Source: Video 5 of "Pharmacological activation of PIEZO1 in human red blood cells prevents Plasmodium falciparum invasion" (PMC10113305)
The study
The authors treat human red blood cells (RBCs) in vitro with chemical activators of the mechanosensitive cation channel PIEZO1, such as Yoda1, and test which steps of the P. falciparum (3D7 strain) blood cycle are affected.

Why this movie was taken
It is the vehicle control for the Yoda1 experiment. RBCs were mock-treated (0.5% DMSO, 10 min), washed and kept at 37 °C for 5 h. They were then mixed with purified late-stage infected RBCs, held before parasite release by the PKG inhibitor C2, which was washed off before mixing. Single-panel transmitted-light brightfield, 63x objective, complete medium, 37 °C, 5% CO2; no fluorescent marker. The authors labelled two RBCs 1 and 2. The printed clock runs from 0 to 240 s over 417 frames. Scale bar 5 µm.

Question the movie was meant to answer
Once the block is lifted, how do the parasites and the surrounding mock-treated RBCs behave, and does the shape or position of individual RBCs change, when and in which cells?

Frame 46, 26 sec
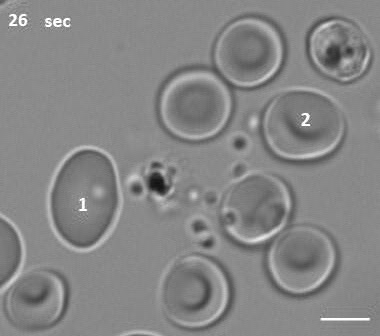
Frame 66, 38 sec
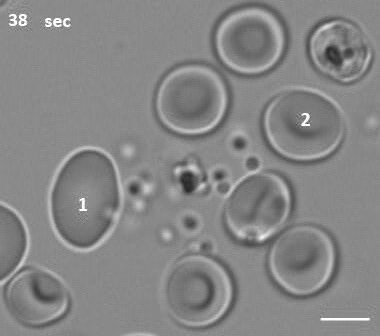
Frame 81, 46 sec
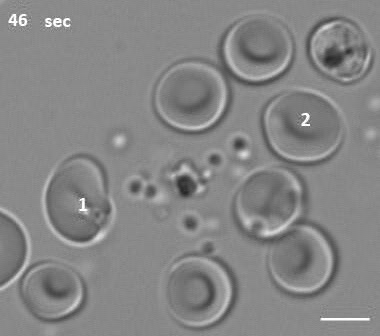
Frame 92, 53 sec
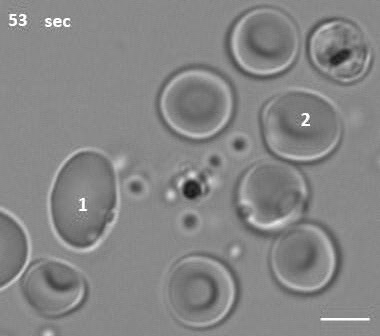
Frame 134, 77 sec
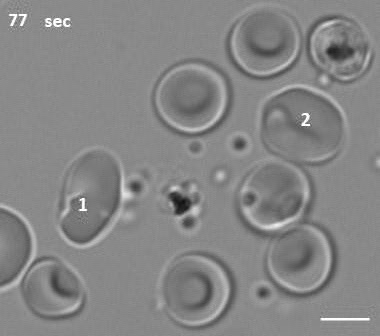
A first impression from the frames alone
Two hosts change shape after a similar delay but in different ways. Frames: RBC 2's probable entry is at about 22-31 s, and its facing edge begins to flatten at about 48-57 s, followed by a furrow and an angular outline. RBC 1's merozoite sinks from view at about 59-60 s and spikes begin at about 92 s. The delays are of the same order (about 20-35 s), yet one cell turns echinocytic and the other never does. Inference: one delayed post-entry signal may act on both cells, with the host's starting shape or membrane reserve deciding whether it becomes spiky or angular and then round. This would mean 'no crenation' does not equal 'no response', which matters when echinocytosis is used to score invasion in control versus Yoda1 cells.

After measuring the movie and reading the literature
Invaded red cell flattens without becoming spiky
In the control movie one of two invaded red blood cells turned spiky about 30 seconds after parasite entry, while the other lost its dimple and became a flat round disc; one cell of each kind cannot show a shared cause, and invaded cells that stay smooth were already known.

The cause of RBC 2's shape change cannot be tested here: there is no height information, no membrane dye and no second control invasion in the 3 movies opened. What can be said rests on two cells.

Of the 2 cells captioned as invaded, 1 crenates. RBC 1 takes in a merozoite at 48-60 s and becomes spiky at 88-92 s, when fine contour roughness rises from 1.2 % to over 4 %. RBC 2 is deformed at 20-22 s, and a notch and faint inner spot follow until about 31 s, so entry is probable rather than resolved. Its left edge flattens from 46-52 s; a furrow and angular outline follow; by about 130 s it is a smooth, dimple-free disc that never spikes.

Several results go against one shared signal. The delays match loosely, 15-22 s against 28-33 s. A second merozoite deformed RBC 1 at 74-79 s on the side where spikes first show. The lower-left cell, not labelled as invaded, also turned angular and furrowed and then recovered, which partly meets the first reader's own refuting condition. RBC 2's edge curvature was low in early frames too, partly through contour error.

Lasting dimple loss to a flat disc is more distinctive: 1 of 2 invaded cells, 0 of 5 dimpled cells not labelled as invaded. At about 9 µm across, RBC 2 ends flat rather than spherical, with the rim contrast RBC 1 had before any contact. The apparent area growth is an edge-optics effect. I infer that RBC 2 lies flat on the glass, but it still drifts and its jitter hardly falls, so adhesion is not shown. Entry as the trigger is untested.

The main point, that smooth does not mean uninvaded, is already known. PMC4344246 reports a mean of 31-38 s to echinocytosis, after 76.7 % of 3D7 invasions. PMC8206130 shows host geometry changing straight after entry. The source's Fig 4a scores invasion and echinocyte separately, near 20 and 12 % in controls, and Fig 4b shows only RBC 1.

What is left is one example of an invaded, non-crenating cell that lost its dimple. Many such invasions imaged in z, beside untouched cells on the same glass, would decide whether it means anything.

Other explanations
1. One delayed post-entry signal, with starting shape deciding the outcome (first reader), about 0.15. For: both changes follow entry; 'top' does not change. Against: one cell per outcome; delays 15-22 s vs 28-33 s unless the angular stage is chosen; second merozoite on RBC 1; an unlabelled cell also became angular and furrowed. RBC 1 began flat and RBC 2 dimpled, so shape and outcome are confounded.
2. Ordinary rocking, tilt or folding, as in the lower-left cell, explains RBC 2's angular, furrowed stage, about 0.3. For: a check. Against: RBC 2 does not return to a dimpled cell for the rest of the movie.
3. The second merozoite triggered or helped RBC 1's crenation, about 0.15. For: timing and side. Against: delay from the first entry is already the printed value.
4. Spherocytic or swollen RBC 2, under 0.05: too wide.
5. Whole-field refocus, under 0.1: neighbours do not switch together.
6. Contact with the infected neighbour, about 0.15 as a contributor: cells close or touching from about frame 84.
These overlap and do not sum to 1.

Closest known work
Nearest: PMC4344246 (opened at passages), P. falciparum live imaging: mean 31-38 s from end of internalisation to echinocytosis, and echinocytosis after most but not all invasions (3D7 76.7 %). Same: delay and smooth invaded cells. Left as new: only that 1 such cell lost its dimple and ended as a flat disc.
PMC8206130 (opened): host reduced volume rises straight after invasion; echinocytosis follows the Ca2+ flux with variable delay. Same: geometry changes before spicules. Differs: towards a sphere, not a flat disc.
PMC3515438 (opened): echinocytosis 30-70 s after internalisation.
PMC6033891 (opened): no match for echinocytosis.
PMC5333951, PMC6750612, PMC4735681: search results only.

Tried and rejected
Projected-area growth as evidence of spreading: rejected, the bright rim changes sides of the edge. Contour runs with misplaced seeds: discarded. RBC 2 contours at frames 110-190 that snapped to the furrow: not used. Centroid jitter as an adhesion test: did not support adhesion. Interior contrast: not specific. lowR shape numbers: contour failure at its neighbour, not used. Search for adhesion-driven flattening: nothing relevant. Duplicate or spliced frames: none found.

